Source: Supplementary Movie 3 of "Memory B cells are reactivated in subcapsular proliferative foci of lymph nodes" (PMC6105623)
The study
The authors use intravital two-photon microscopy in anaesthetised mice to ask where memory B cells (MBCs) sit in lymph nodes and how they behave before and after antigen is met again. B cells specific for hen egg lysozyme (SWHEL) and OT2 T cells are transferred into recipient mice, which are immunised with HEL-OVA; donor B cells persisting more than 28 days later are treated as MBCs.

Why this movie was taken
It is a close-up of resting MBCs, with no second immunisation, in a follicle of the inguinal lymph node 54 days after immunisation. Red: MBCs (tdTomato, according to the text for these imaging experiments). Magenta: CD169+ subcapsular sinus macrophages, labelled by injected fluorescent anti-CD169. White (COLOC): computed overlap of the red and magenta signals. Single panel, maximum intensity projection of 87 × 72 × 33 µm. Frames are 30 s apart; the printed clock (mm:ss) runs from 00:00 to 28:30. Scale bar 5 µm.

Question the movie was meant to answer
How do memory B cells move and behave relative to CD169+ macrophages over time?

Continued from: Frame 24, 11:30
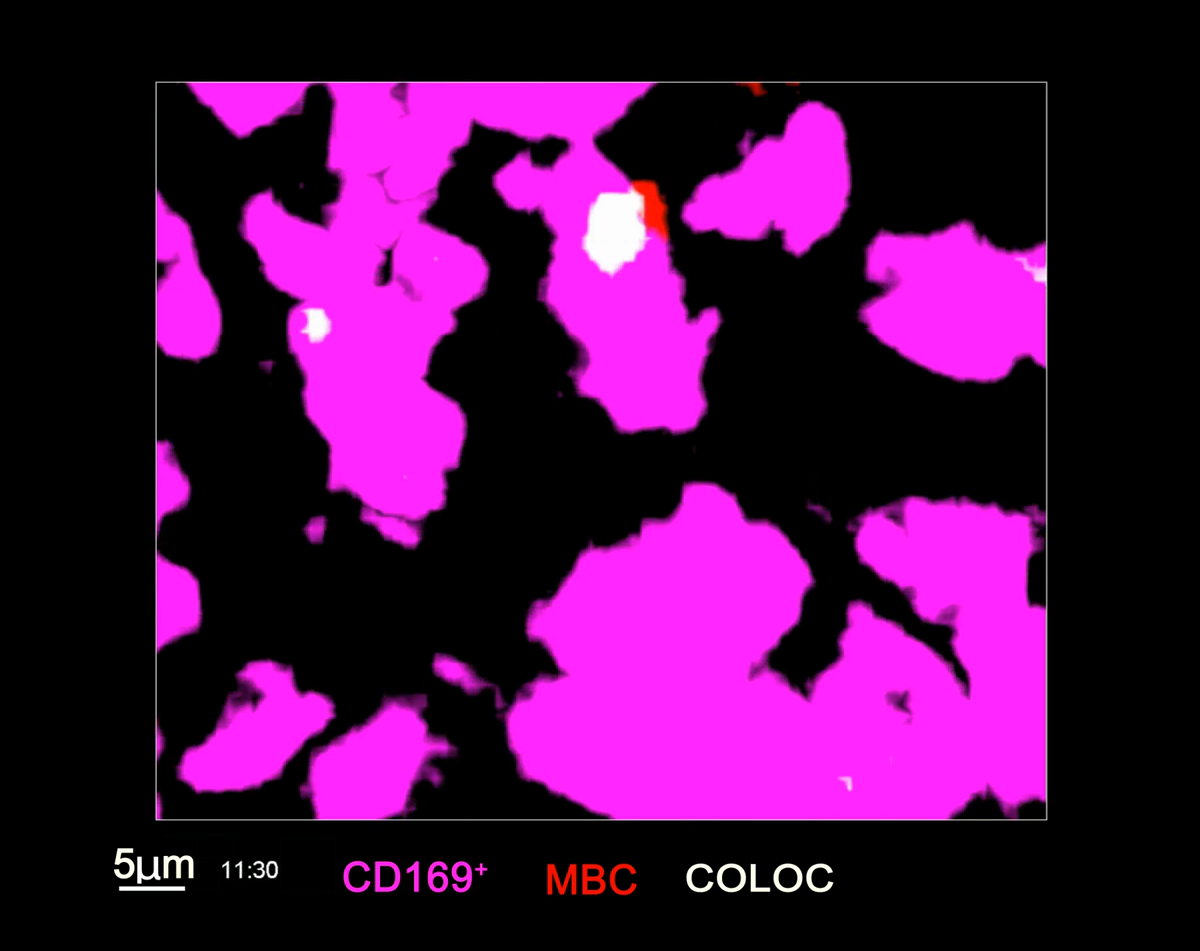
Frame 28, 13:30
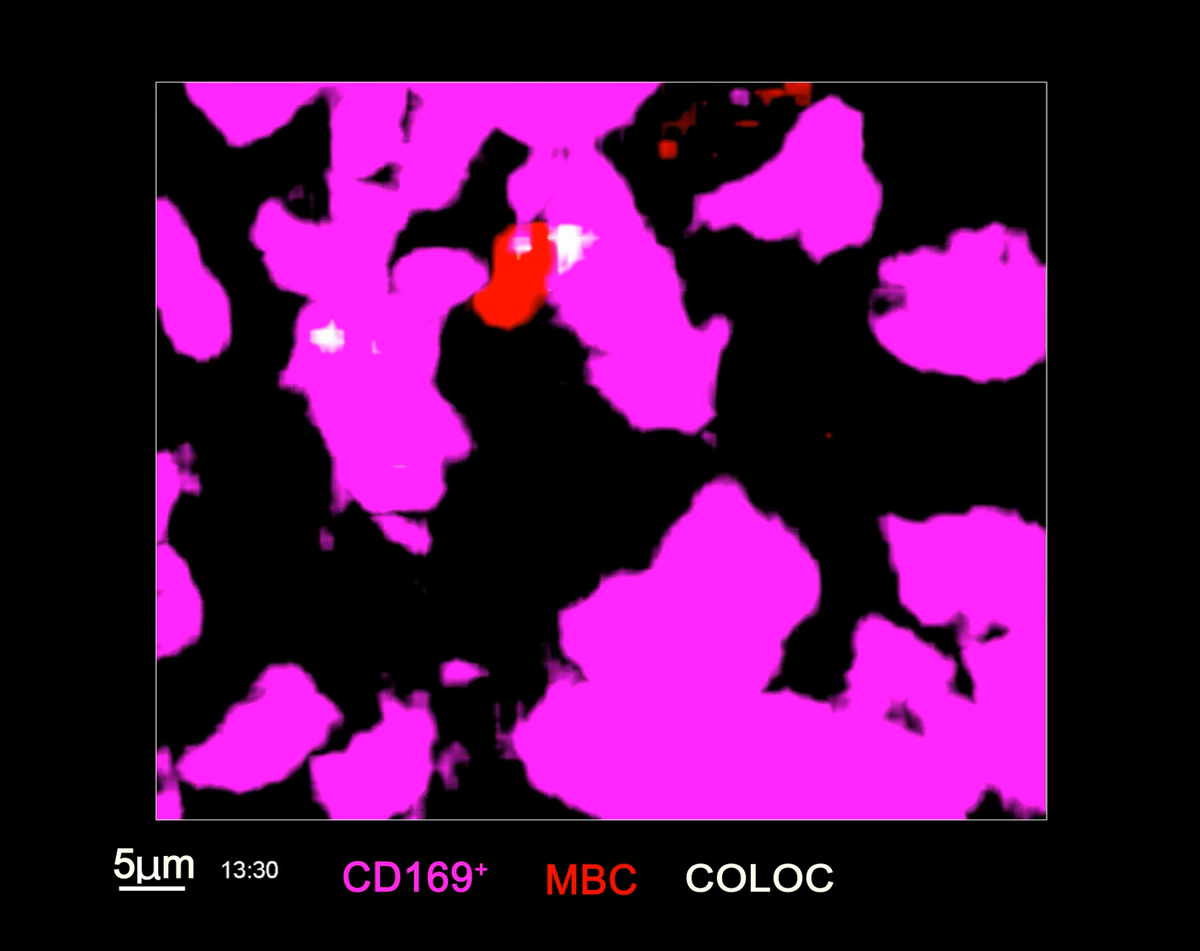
The MBC crosses the macrophage from one flank to the other and crawls off the far side, ending a contact of roughly four minutes without arrest. It pauses until 12:00, then by 12:30 spreads into a band about 9 µm long with overlap reaching the opposite flank. By 13:00 its front emerges there, and by 13:30 most of its body lies in the gap, with about 3 µm of overlap left at the rear. This pause, stretch and release probably reflects a new actin-driven front followed by rear contraction. Crossing intact further argues against engulfment and fits passage above or below the macrophage.

Most of the emerged body carries no detectable CD169 signal, so membrane transfer remains unsupported; the speck at its upper end lies where a small macrophage lobe abuts it. The MBC now also borders the next macrophage cluster, so another handover is possible.

The scattered tdTomato+ pieces near the field edge are probably the second MBC, only partly captured, rather than a cell breaking up.

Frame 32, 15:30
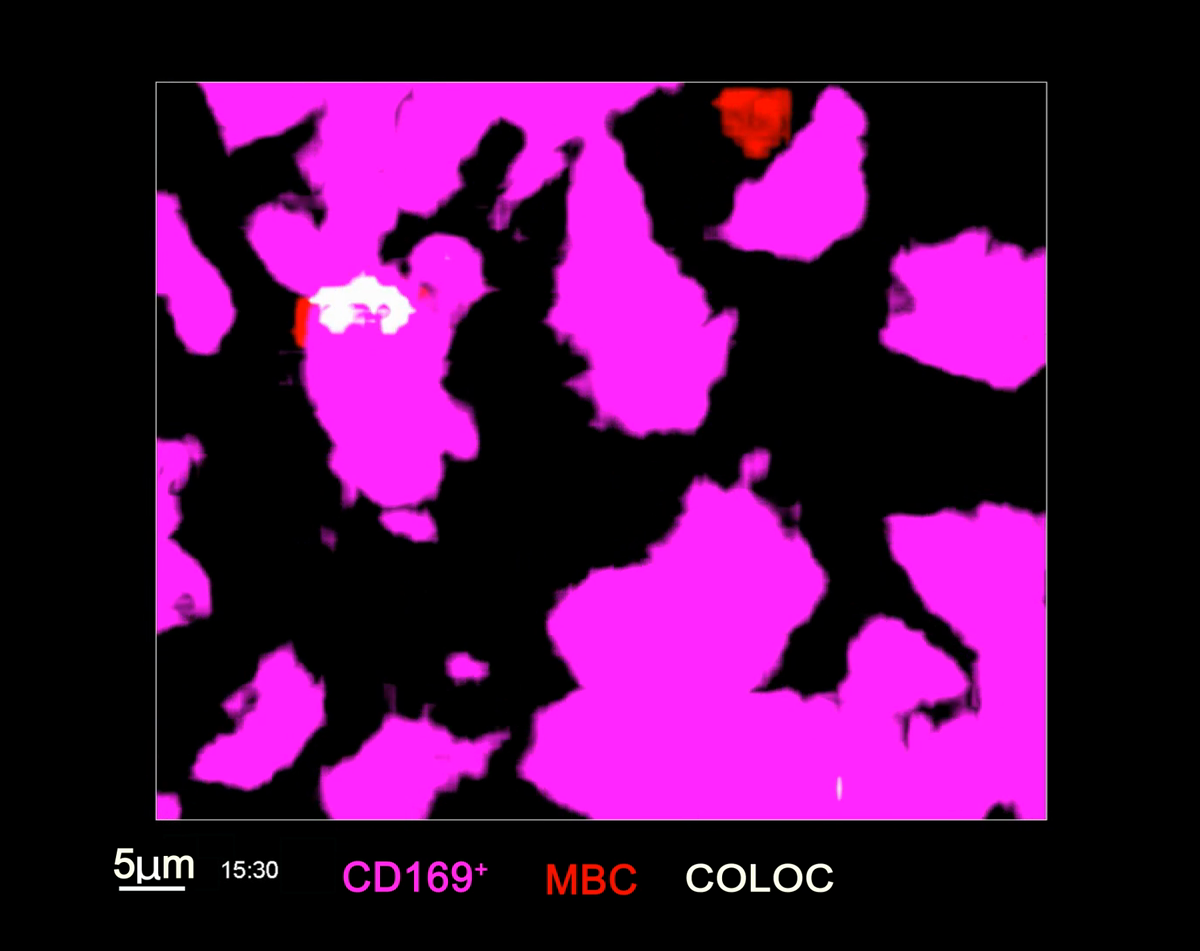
The MBC hands over again, this time to the elongated macrophage, its third prolonged partner. By 14:00 its body lies against that cell's side lobe, with only a thin tail reaching back toward the macrophage it left. At 14:30 tdTomato shows on both sides of the lobe, so the MBC is probably threading past it above or below. It then empties the gap by 15:00 and spreads across the macrophage's neck. By 15:30 overlap forms a band about 9 µm wide, its front already emerging on the far flank and a speck of tail left beside the lobe. Continuous forward flow with no arrest suggests the macrophage surface supports crawling rather than trapping the cell.

The long-standing patch was there before this MBC arrived and now merges with its overlap. If it remains after the cell leaves, retained material becomes more likely.

The second MBC's fragments consolidate into one compact body beside another macrophage, supporting partial capture rather than breakup; it shows no overlap yet.

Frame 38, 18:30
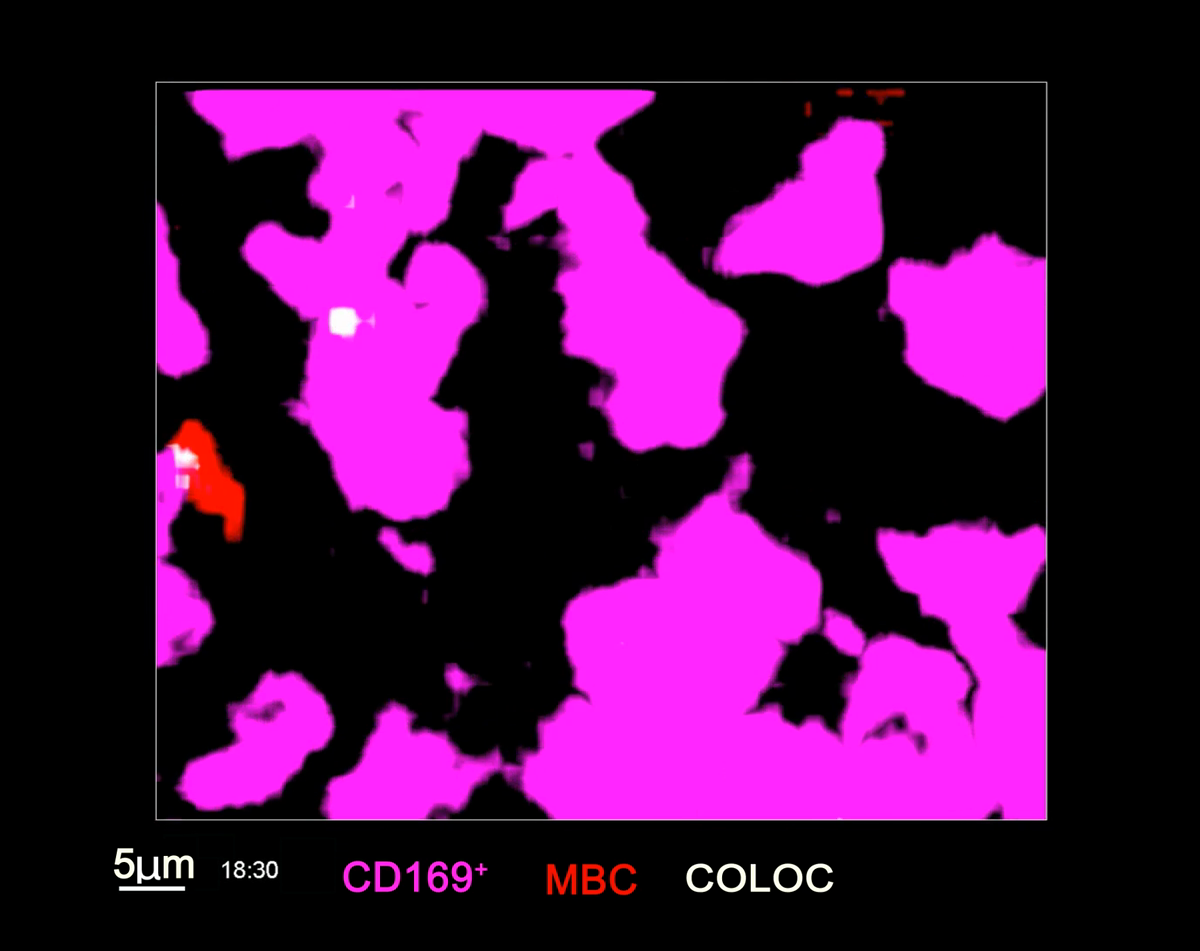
The MBC crosses the elongated macrophage and leaves it after about two and a half minutes, then hands itself on to two more macrophages. From 15:30 to 16:30 it advances roughly 10 µm, stretching across the gap with its front near the next macrophage's tip and a thin tail still on the old one. It then slows and shortens: at 17:00 a small overlap marks contact with that tip, and by 17:30 it spans the space to the macrophage beyond, with two prongs splayed back into the gap. By 18:00 it has shifted onto this second cell and is elongating along it by 18:30. The slowing fits adhesion plus probing for a new direction, again without lasting arrest.

The long-standing patch remains after the MBC departs, at about its original size, so engulfed or attached tdTomato+ material is now the better reading; spurious signal in the macrophage is also possible.

The second MBC largely withdraws from the imaged volume by 17:30, with no clear sustained overlap.

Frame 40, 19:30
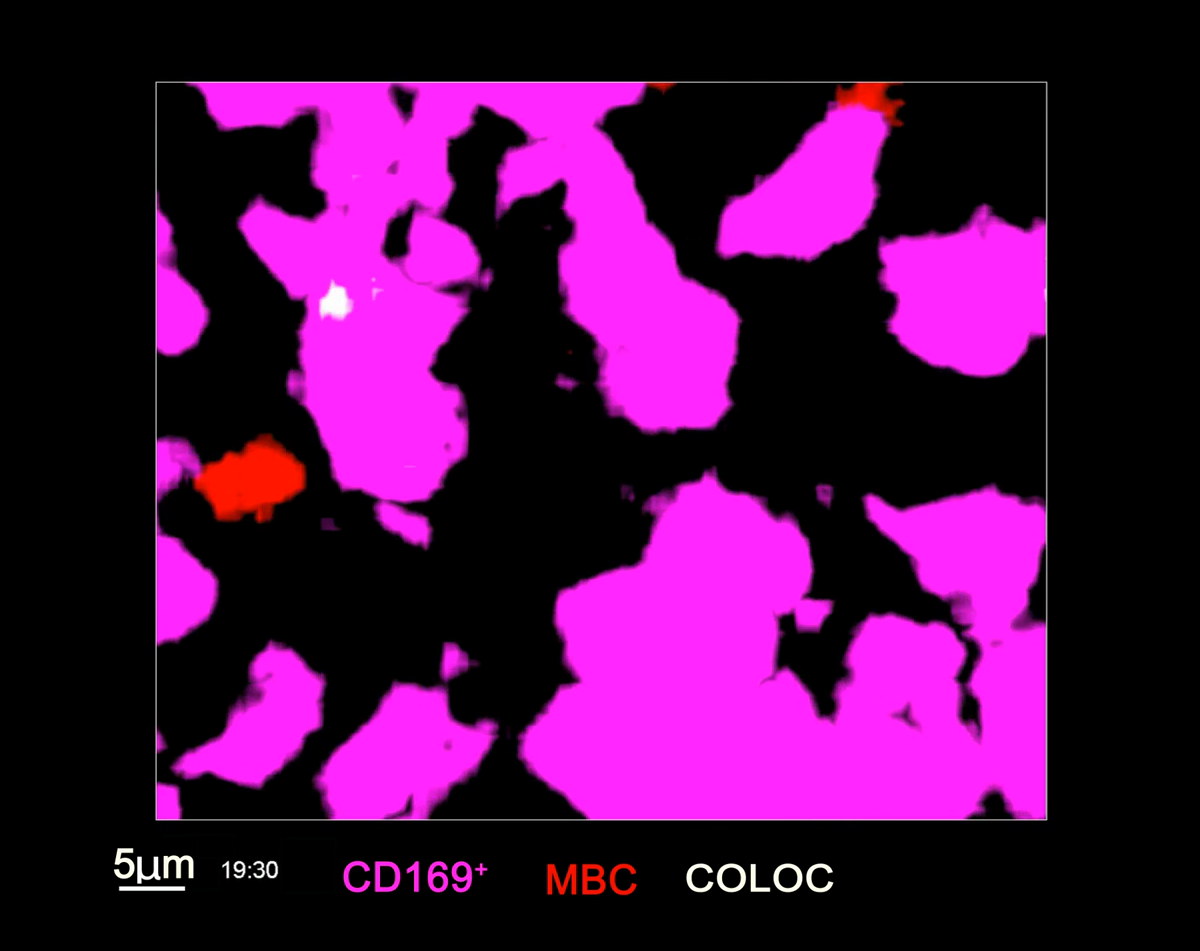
The MBC turns away from the macrophage it had just reached and points back toward the elongated macrophage it left about three minutes ago, so its patrol can reverse as well as hand on from cell to cell. By 19:00 it has changed from a thin body lying along the macrophage into a compact one bulging into the gap, with overlap confined to a strip at its rear. By 19:30 that overlap is gone, but the rear still touches the macrophage, whose contacted part now shows as a small CD169+ lobe cut by the edge of the imaged volume. The front lies about 2 µm from the elongated cell without overlapping it. Shortening and loosening at the rear probably reflect repolarisation: a new actin-driven front forms on the opposite side. Visible overlap lasted little more than a minute, but with the rear still touching, the visit may not be over. The freed body shows no detectable CD169 signal.

The long-standing patch stays in place. tdTomato signal, probably the second MBC, returns against the tip of another macrophage, without clear overlap.

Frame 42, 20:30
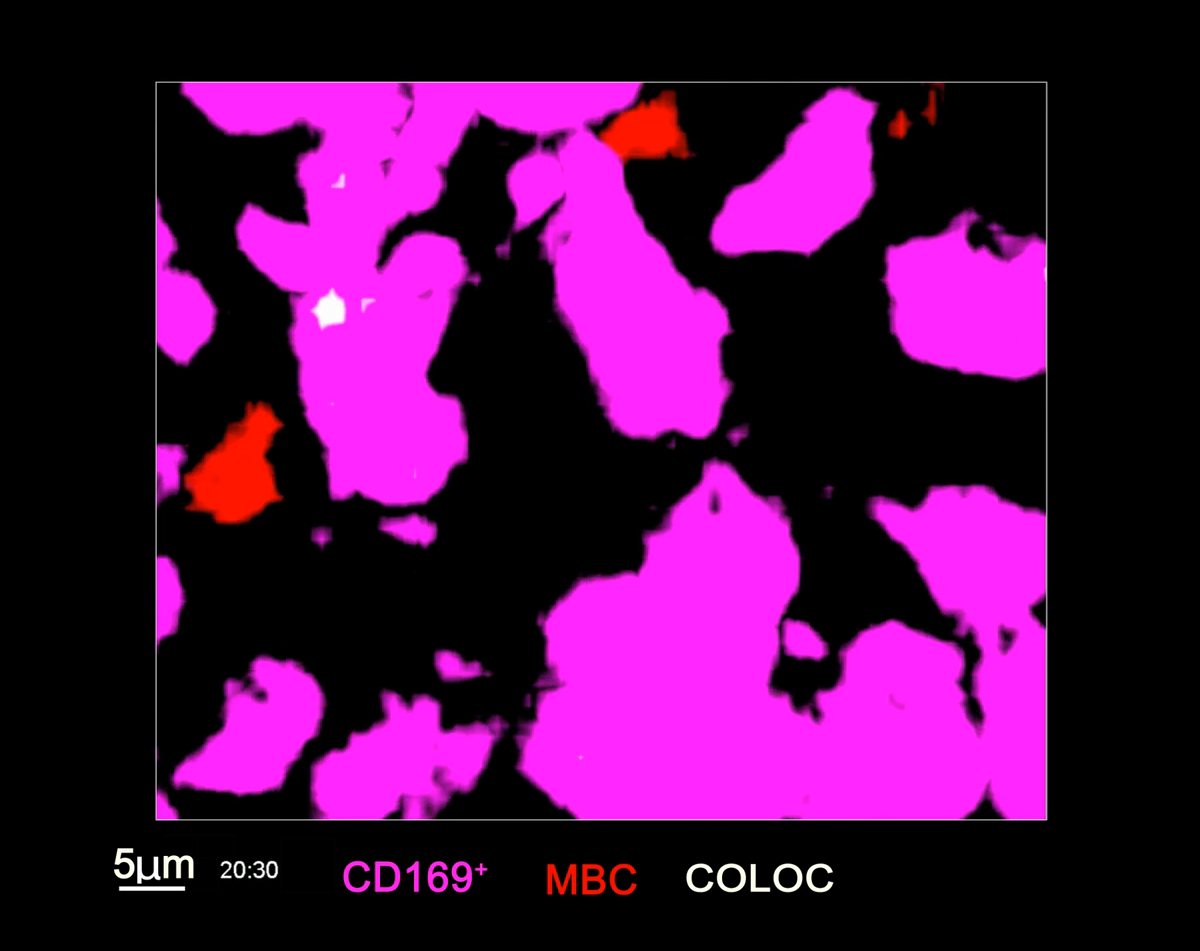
The MBC stops short of the elongated macrophage and pauses in the gap to choose a new direction, so its turn back has not become a second visit. By 20:00 it has rounded up and its leading side has drawn back, while a small bump rises on its flank. By 20:30 that bump is a blunt prong about 4–5 µm long, pointing up the channel beside the elongated macrophage, while the body has shifted only a micrometre or two. This probably reflects one actin-driven front collapsing as another wins. It pauses without detectable overlap, yet its rear stays within about half a micrometre of the macrophage lobe it crawled along at 18:30, so a light tether to that cell remains possible.

A compact tdTomato+ body enters beside the upper end of another macrophage, without clear overlap, as the signal at the neighbouring macrophage's tip dwindles to fragments. Both were present at 20:00, well apart, so these are probably two MBCs, and which was the earlier second cell is uncertain. The long-standing patch persists without any MBC nearby.

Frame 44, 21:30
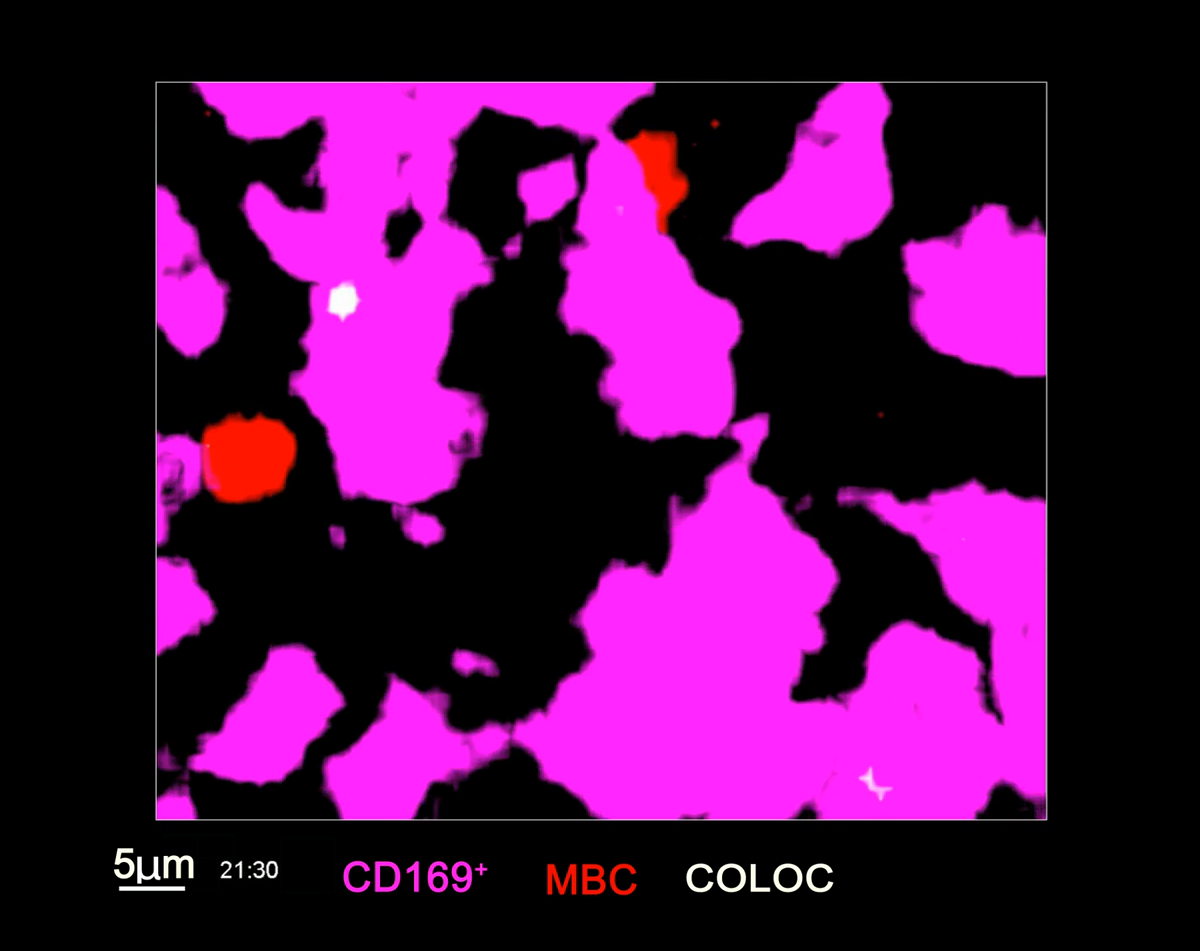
The MBC abandons its new direction and stays paused, while a second MBC begins crawling along its own macrophage. By 21:00 the first cell has stretched and narrowed along the channel beside the elongated macrophage. By 21:30 the prong is gone and the body has rounded to about 7 µm, with almost no net advance. Probably this front also failed to stabilise and the cell lost polarity. It still abuts the macrophage lobe it reached at 18:00, with barely any overlap, so it has now lingered beside one macrophage for over three minutes. Light adhesion to that lobe and a simple loss of direction both remain possible.

The second MBC lengthens down its macrophage's flank, its tapered front advancing about 5 µm in a minute without clear overlap, which fits sliding along the surface. The fragments of the other tdTomato+ cell have gone.

A broad macrophage tip also joins the small CD169+ piece near its neighbour and holds for 30 s, consistent with a mobile process bridging them.

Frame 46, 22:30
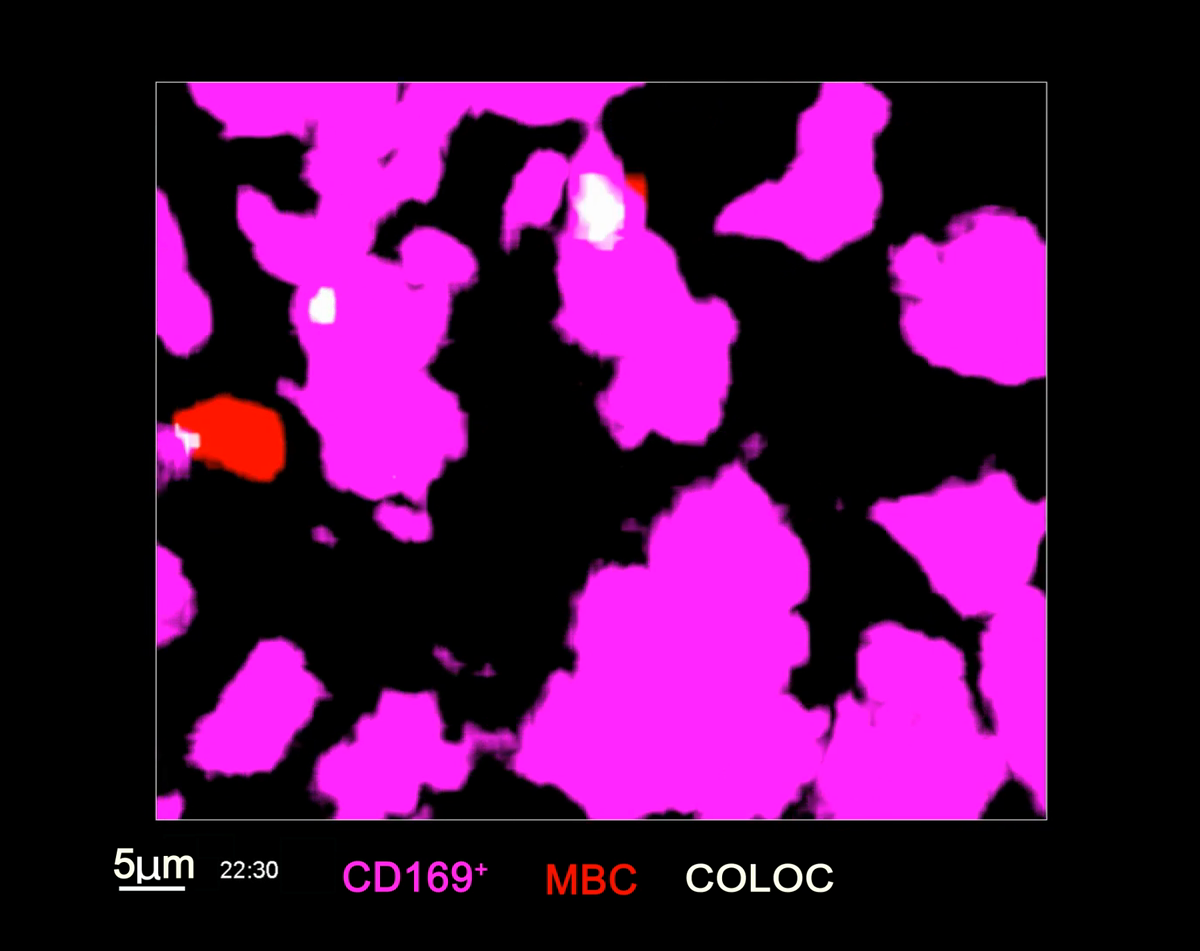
The second MBC stops sliding along its macrophage's flank and moves across it, its first clear, broad overlap with this cell. At 22:00 it forks, with a short prong pointing away into the gap, while a separate overlap patch about 2 µm wide appears inside the macrophage's outline. By 22:30 the prong is gone, only a remnant stays on the flank, and the overlap is about 4 × 6 µm. This trade-off suggests that one front won and the body followed it above or below the macrophage, although a different MBC arriving is possible.

The first MBC remains paused but lengthens to 8–9 µm, and it renews overlap with the macrophage lobe beside it, a speck of about 2 µm. After allowing for tissue drift, its body has moved only about 1.5 µm, so this is probing of the same macrophage rather than renewed travel.

The long-standing patch drifts with its macrophage, as retained material would. The macrophage bridge has separated again, so that join was transient.

